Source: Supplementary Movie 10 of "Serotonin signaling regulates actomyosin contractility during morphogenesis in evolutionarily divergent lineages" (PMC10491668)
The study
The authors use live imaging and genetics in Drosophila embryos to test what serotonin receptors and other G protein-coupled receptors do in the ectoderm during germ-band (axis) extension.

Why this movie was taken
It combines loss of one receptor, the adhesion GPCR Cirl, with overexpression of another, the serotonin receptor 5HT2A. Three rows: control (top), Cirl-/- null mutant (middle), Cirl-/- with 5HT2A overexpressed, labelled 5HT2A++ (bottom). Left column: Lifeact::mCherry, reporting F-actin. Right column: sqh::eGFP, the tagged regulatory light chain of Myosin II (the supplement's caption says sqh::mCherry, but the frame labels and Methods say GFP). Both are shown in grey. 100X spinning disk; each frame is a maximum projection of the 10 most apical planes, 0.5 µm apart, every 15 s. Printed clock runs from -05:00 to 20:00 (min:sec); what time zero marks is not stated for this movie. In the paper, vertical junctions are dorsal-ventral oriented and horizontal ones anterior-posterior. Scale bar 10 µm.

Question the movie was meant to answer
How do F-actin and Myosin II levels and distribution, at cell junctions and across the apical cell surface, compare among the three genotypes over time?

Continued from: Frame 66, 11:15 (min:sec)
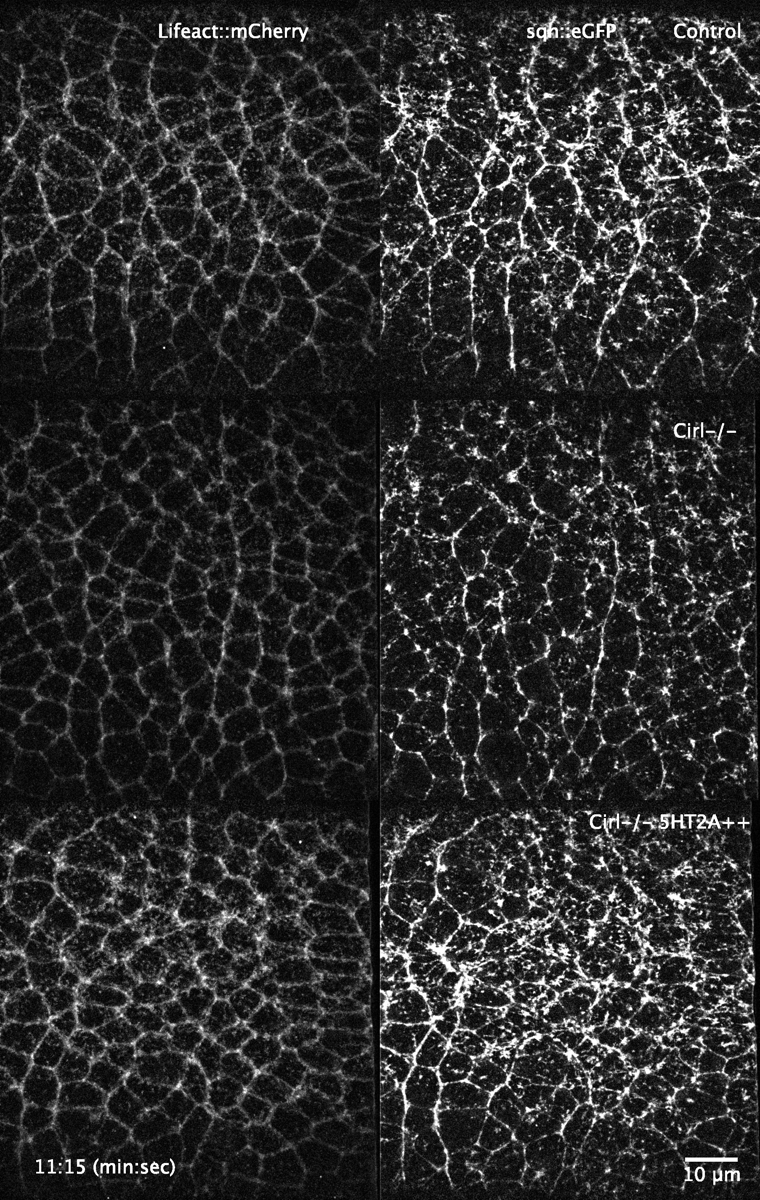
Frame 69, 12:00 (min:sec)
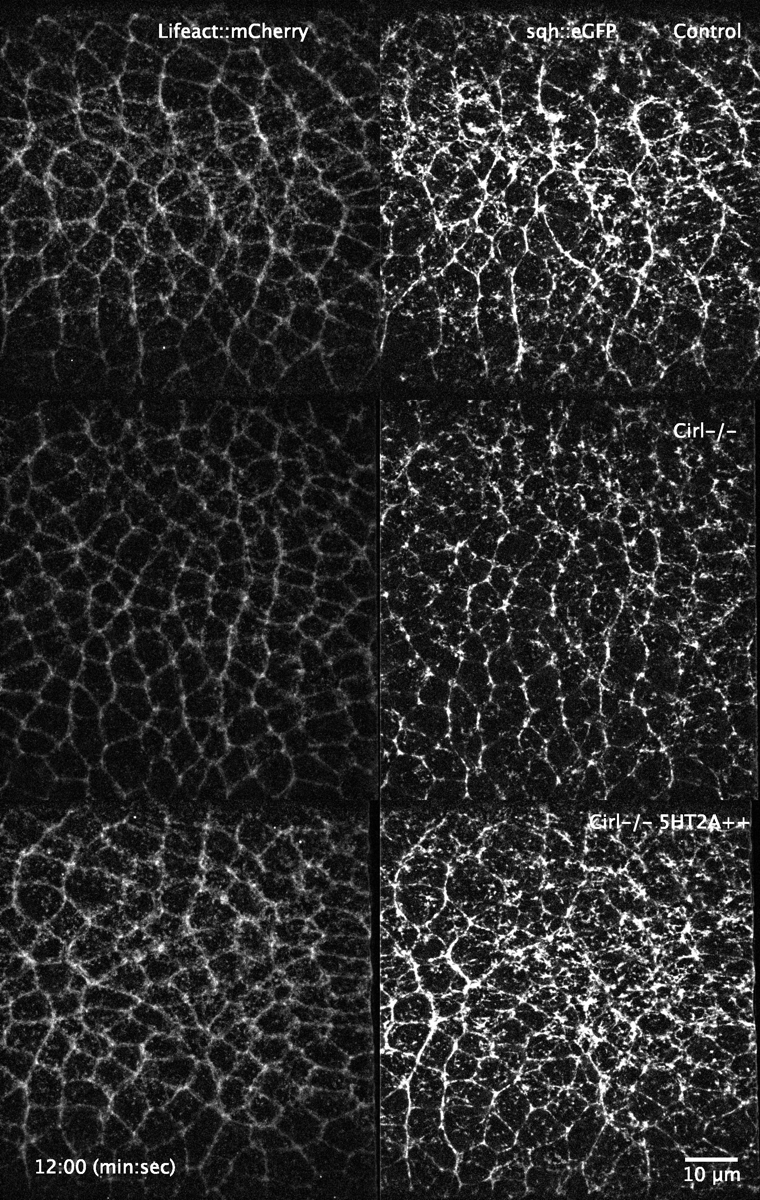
Control cells keep remodelling their contractile network, with motor gathering on new junctions while older cables relax. Next to the cable that thickened by 11:15, a broken line of puncta becomes a continuous, curved Myosin II cable by 11:45-12:00, whereas the earlier cable thins and bends. Medial puncta also spread toward the quieter margin by 12:00. That earlier consolidation was therefore short-lived, and probably reflects cyclic loading of junctions. Deep in the active region, Myosin II encircles a rounded apex; this could be local contraction or early mitotic rounding, but I see no division.

Cirl-/- cells fragment their long cable into beads while several parallel vertical lines strengthen around it. Low-level motor is thus being shared among more aligned junctions, so polarity still does not require Cirl.

Cirl-/- 5HT2A++ cells disperse the bright focus but retain thick regional cables, and another vertical cable becomes distinct farther into the field by 12:00. Surviving polarity cues apparently act beyond that one end, alongside persistently dense medial clusters.

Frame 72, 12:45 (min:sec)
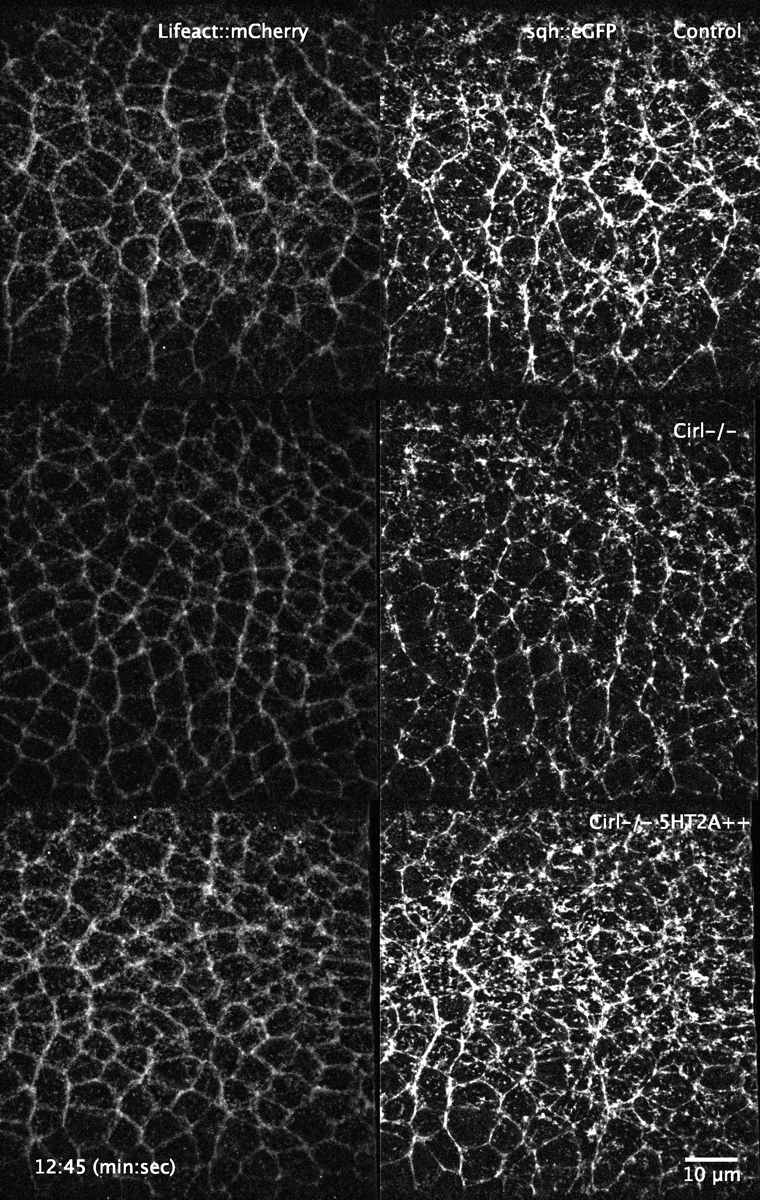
Control cells run another contractile cycle, in which a medial surge overlaps with reloading of the vertical junctions. Medial Myosin II is dense in the active region at 12:15-12:30. By 12:45 a central vertical cable is thicker, and a compact focus has formed on a nearby junction. F-actin concentrates at that focus too, so this is probably local contraction of the actin network and not motor recruitment alone. The curved cable that formed by 12:00 thins, and another breaks up among medial puncta, which again fits cyclic loading. The Myosin II ring around the rounded apex also disperses without a visible division, making a transient pulse likelier than mitotic rounding.

Cirl-/- cells gather short horizontal streaks at one margin and a small medial cluster mid-field by 12:45, while beaded vertical lines persist. They can still pulse, but more weakly and locally.

Cirl-/- 5HT2A++ cells build a dense medial cluster at 12:15-12:30 that loosens by 12:45. The paired regional cables persist, and overall Myosin II still edges upward.

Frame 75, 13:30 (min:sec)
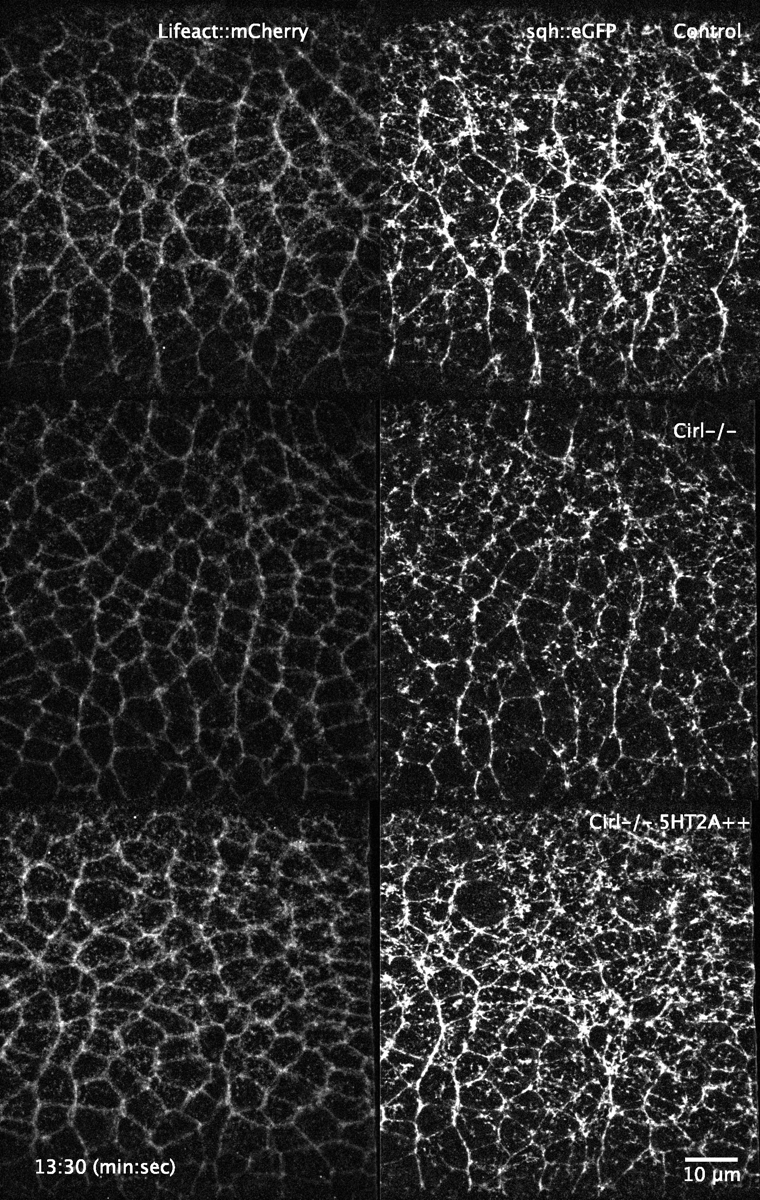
Control cells again shift from medial crowding to loaded vertical junctions. Near the quieter margin, medial Myosin II is dense at 12:45. By 13:15 a nearly continuous vertical cable runs through that area, and it remains at 13:30, while the neighbouring outer cable also thickens. This repeats the medial-then-junctional order locally, though flow and independent recruitment remain indistinguishable. Meanwhile the central cable breaks into thinner segments and the F-actin-rich focus loosens, so that contraction was transient.

Cirl-/- cells lose their horizontal streaks and mid-field cluster within 15-30 s, confirming brief pulses. Two vertical cables become more continuous by 13:30, so even sparse motor still organises along the axis.

Cirl-/- 5HT2A++ cells remain highly active but unevenly so: by 13:15-13:30 one large, rounded apex has little medial Myosin II inside an F-actin outline. It may be relaxing between pulses or rounding for mitosis; no division is visible. One of the paired regional cables thins while the other persists, and dense Myosin II gathers around a small apex elsewhere.

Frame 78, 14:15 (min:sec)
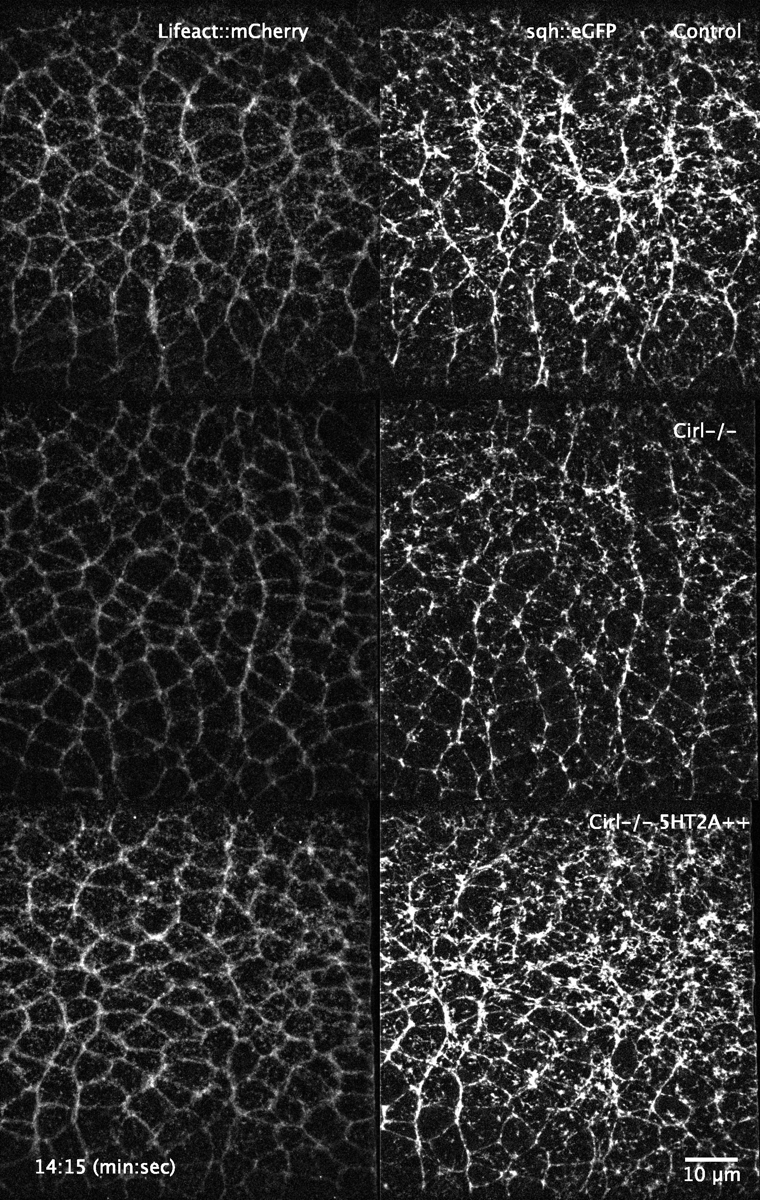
Control cells run another medial surge, and this time it loads more than vertical junctions. Medial Myosin II stays dense across the active region at 13:45-14:00. By 14:15 a thick vertical cable there curves into a bright, roughly horizontal segment, with crowded apices alongside and stronger F-actin on the vertical part. Planar bias is therefore a tendency rather than an absolute rule, although some of the horizontal signal may be medial motor lying against the junction.

Cirl-/- cells maintain their long vertical cable, with matching F-actin, and briefly gather a small Myosin II cluster at its upper end. Medial motor elsewhere remains sparse, so recruitment is still limited.

Cirl-/- 5HT2A++ cells reload the regional cable that had thinned, so both members of the pair are thick again by 14:00-14:15. The large rounded apex becomes less distinct and regains some Myosin II puncta, making relaxation between pulses likelier than mitotic rounding. Dense motor around the small apex disperses, while overall activity stays on its plateau.

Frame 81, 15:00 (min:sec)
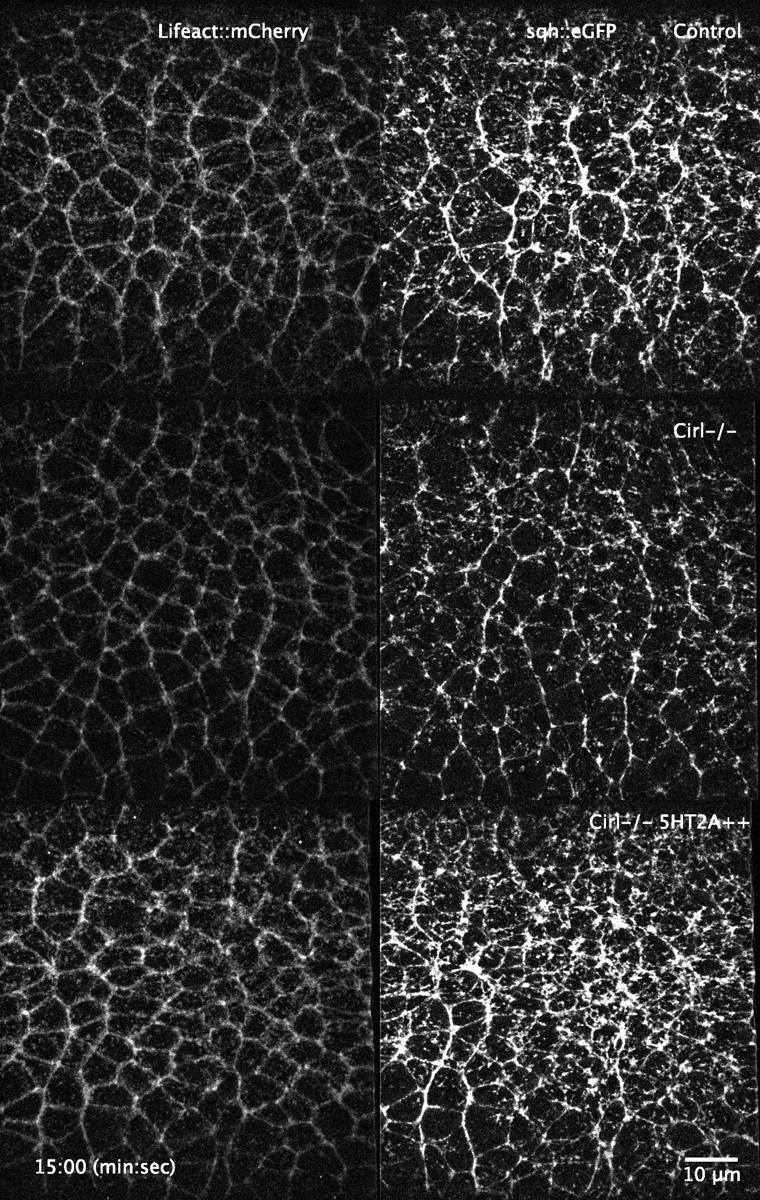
Control cells let the horizontal Myosin II load go within about 30 s while vertical junctions keep theirs. The bright, roughly horizontal segment seen at 14:15 weakens by 14:45. By 15:00 the cable above it descends to a vertex and continues along the sides of a rounded cell apex. Its loss is consistent with planar cues stabilising motor better on vertical junctions, or with a medial surge lying briefly against that contact. The F-actin enrichment on the vertical part also eases, so that contraction was transient.

Cirl-/- cells disperse the small cluster at the upper end of their long cable by 14:45. The cable's upper part becomes beaded, while its lower part and a neighbouring vertical line stay linked, again redistributing a limited motor supply.

Cirl-/- 5HT2A++ cells condense a ragged horizontal band near the upper ends of the paired cables into a bright focus by 14:45, still present at 15:00, where F-actin outlines meet. This probably marks a strongly contracting vertex, but no neighbour exchange is resolved. Medial clusters elsewhere remain dense.

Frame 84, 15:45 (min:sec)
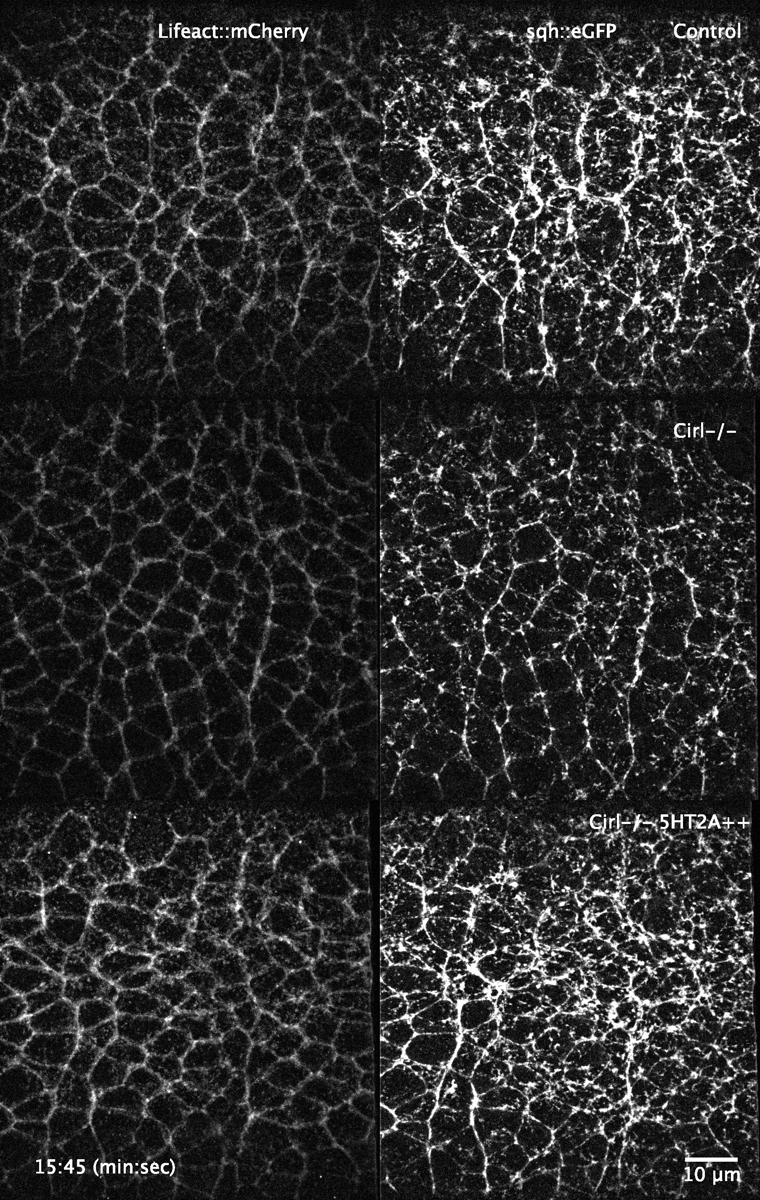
Control cells reload both apical pools: by 15:45 medial clusters crowd the active region, while two near-parallel vertical cables flank one cell and meet a bright, roughly horizontal segment above the rounded apex. That contact takes up motor again soon after a similar horizontal load faded, so its loading seems recurrent and brief, although medial motor pressed against the junction would look similar.

Cirl-/- cells again shift their limited motor along the long cable. Its middle stretch thickens by 15:45, with matching F-actin, and other vertical lines persist as beads, so alignment holds while medial puncta stay sparse.

Cirl-/- 5HT2A++ cells stretch the bright focus into a short oblique band linking neighbouring vertices, then partly loosen it. It does not collapse into a resolved exchange, so calling it a strongly contracting vertex was premature. Nearby apices between the paired cables lose medial Myosin II while their outlines stay loaded, and one paired cable thins as another vertical line sharpens farther into the field. The plateau thus conceals local relaxation.

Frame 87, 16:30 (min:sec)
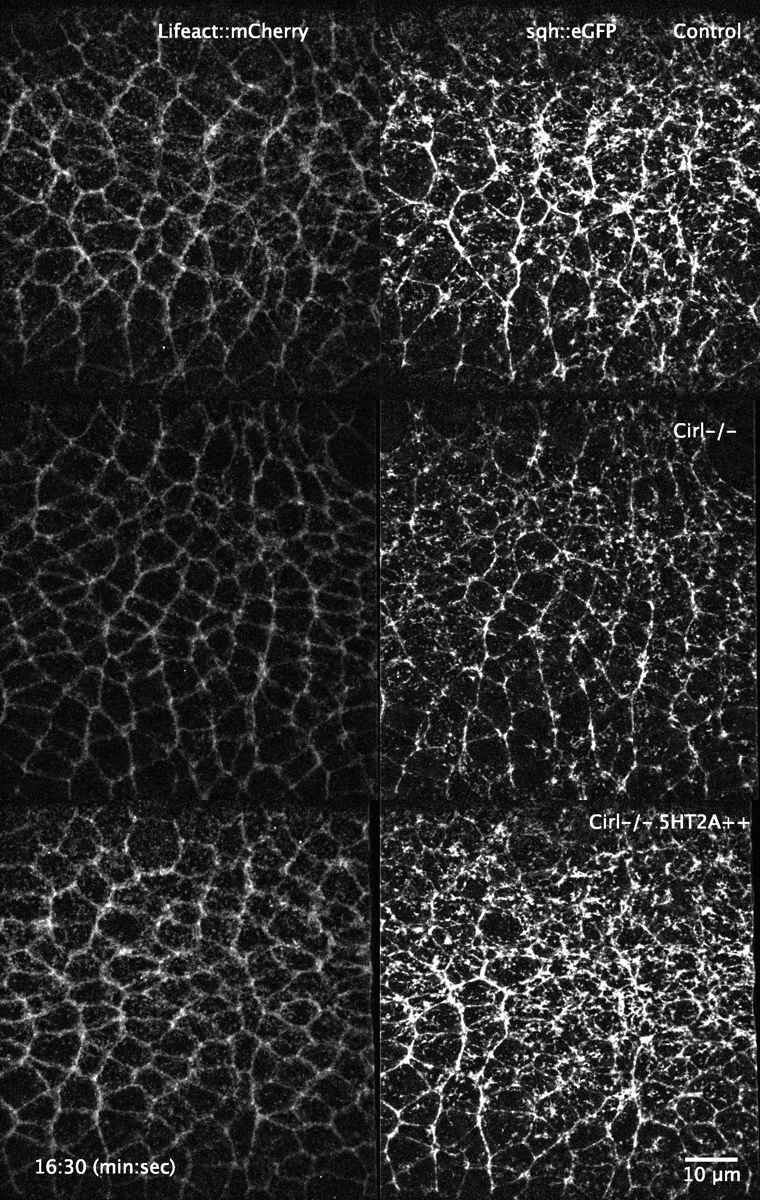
Control cells shift from loaded cables into another medial surge. The two cables flanking one cell lose their clean outline as puncta crowd the surrounding apices by 16:15-16:30, and the horizontal contact between them shrinks to a compact focus, again a brief load. F-actin strengthens beside one of these clusters, suggesting local network contraction. Another long vertical cable nearby remains thick and continuous, so junctional motor outlasts the medial turnover.

Cirl-/- cells let the middle stretch of their long cable thin into beads, with a small focus persisting lower down, while another vertical line stays linked. A brief cluster appears near one margin by 16:30, but medial recruitment stays low.

Cirl-/- 5HT2A++ cells resolve the oblique band into loaded junctions that join the upper ends of the paired cables, and the thinned member regains motor. The line farther into the field breaks into puncta amid dense medial streaks. A large apex above the pair is nearly clear of medial Myosin II by 16:15-16:30, probably relaxing between pulses.

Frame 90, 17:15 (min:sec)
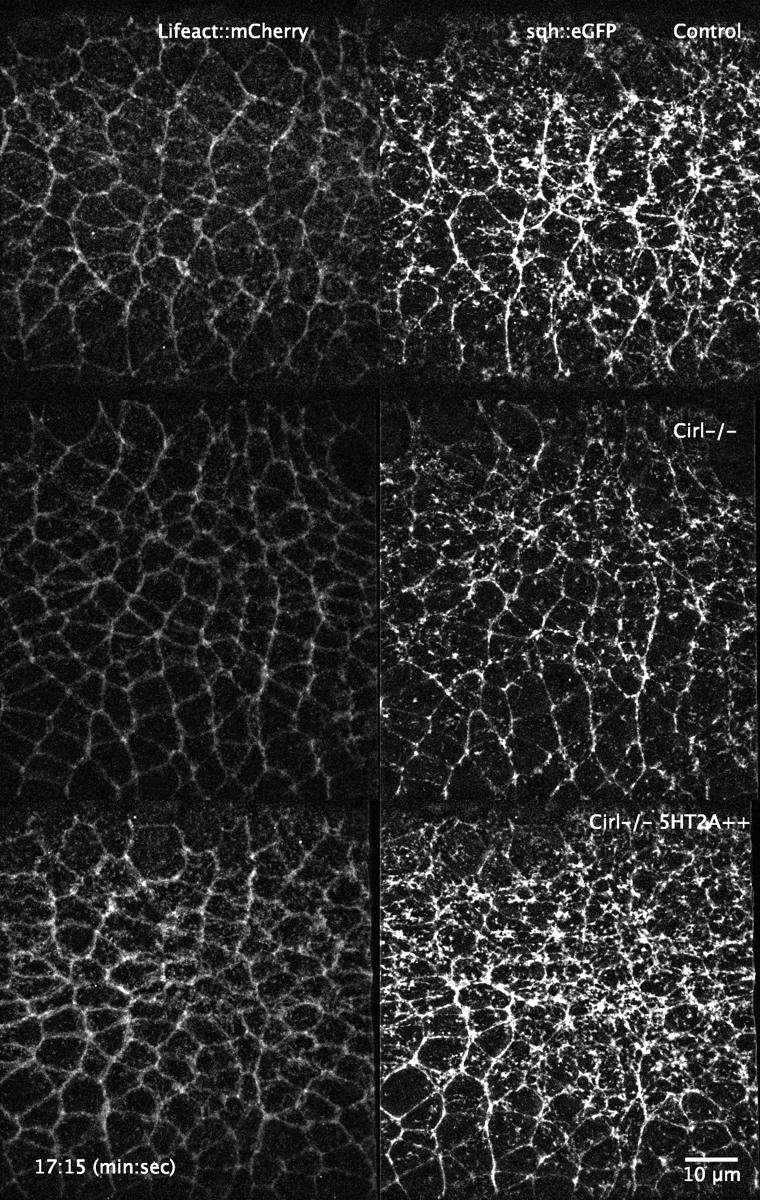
Control cells come out of the medial surge with vertical junctions loaded again. Puncta and bright foci crowd the active region at 16:45-17:00. By 17:15 several long vertical Myosin II cables stand out, and one large apex is outlined by motor with a sparse interior. F-actin outlines turn hazier at 17:15, but the overall F-actin level is unchanged, so this is probably a brief focus change and says nothing about actin assembly. F-actin does concentrate around one very small apex, which may be contracting, but no exchange is resolved.

Cirl-/- cells relink the beads of their long cable into a nearly continuous line by 17:15, while medial puncta stay sparser than in control.

Cirl-/- 5HT2A++ cells show sharper regional differences. The large apex above the paired cables refills with puncta, supporting relaxation between pulses. Beside the pair, rounded apices at the field's edge lose medial Myosin II but keep thick outlines; mitotic rounding is possible, though no division is visible. The vertical line farther into the field re-forms.

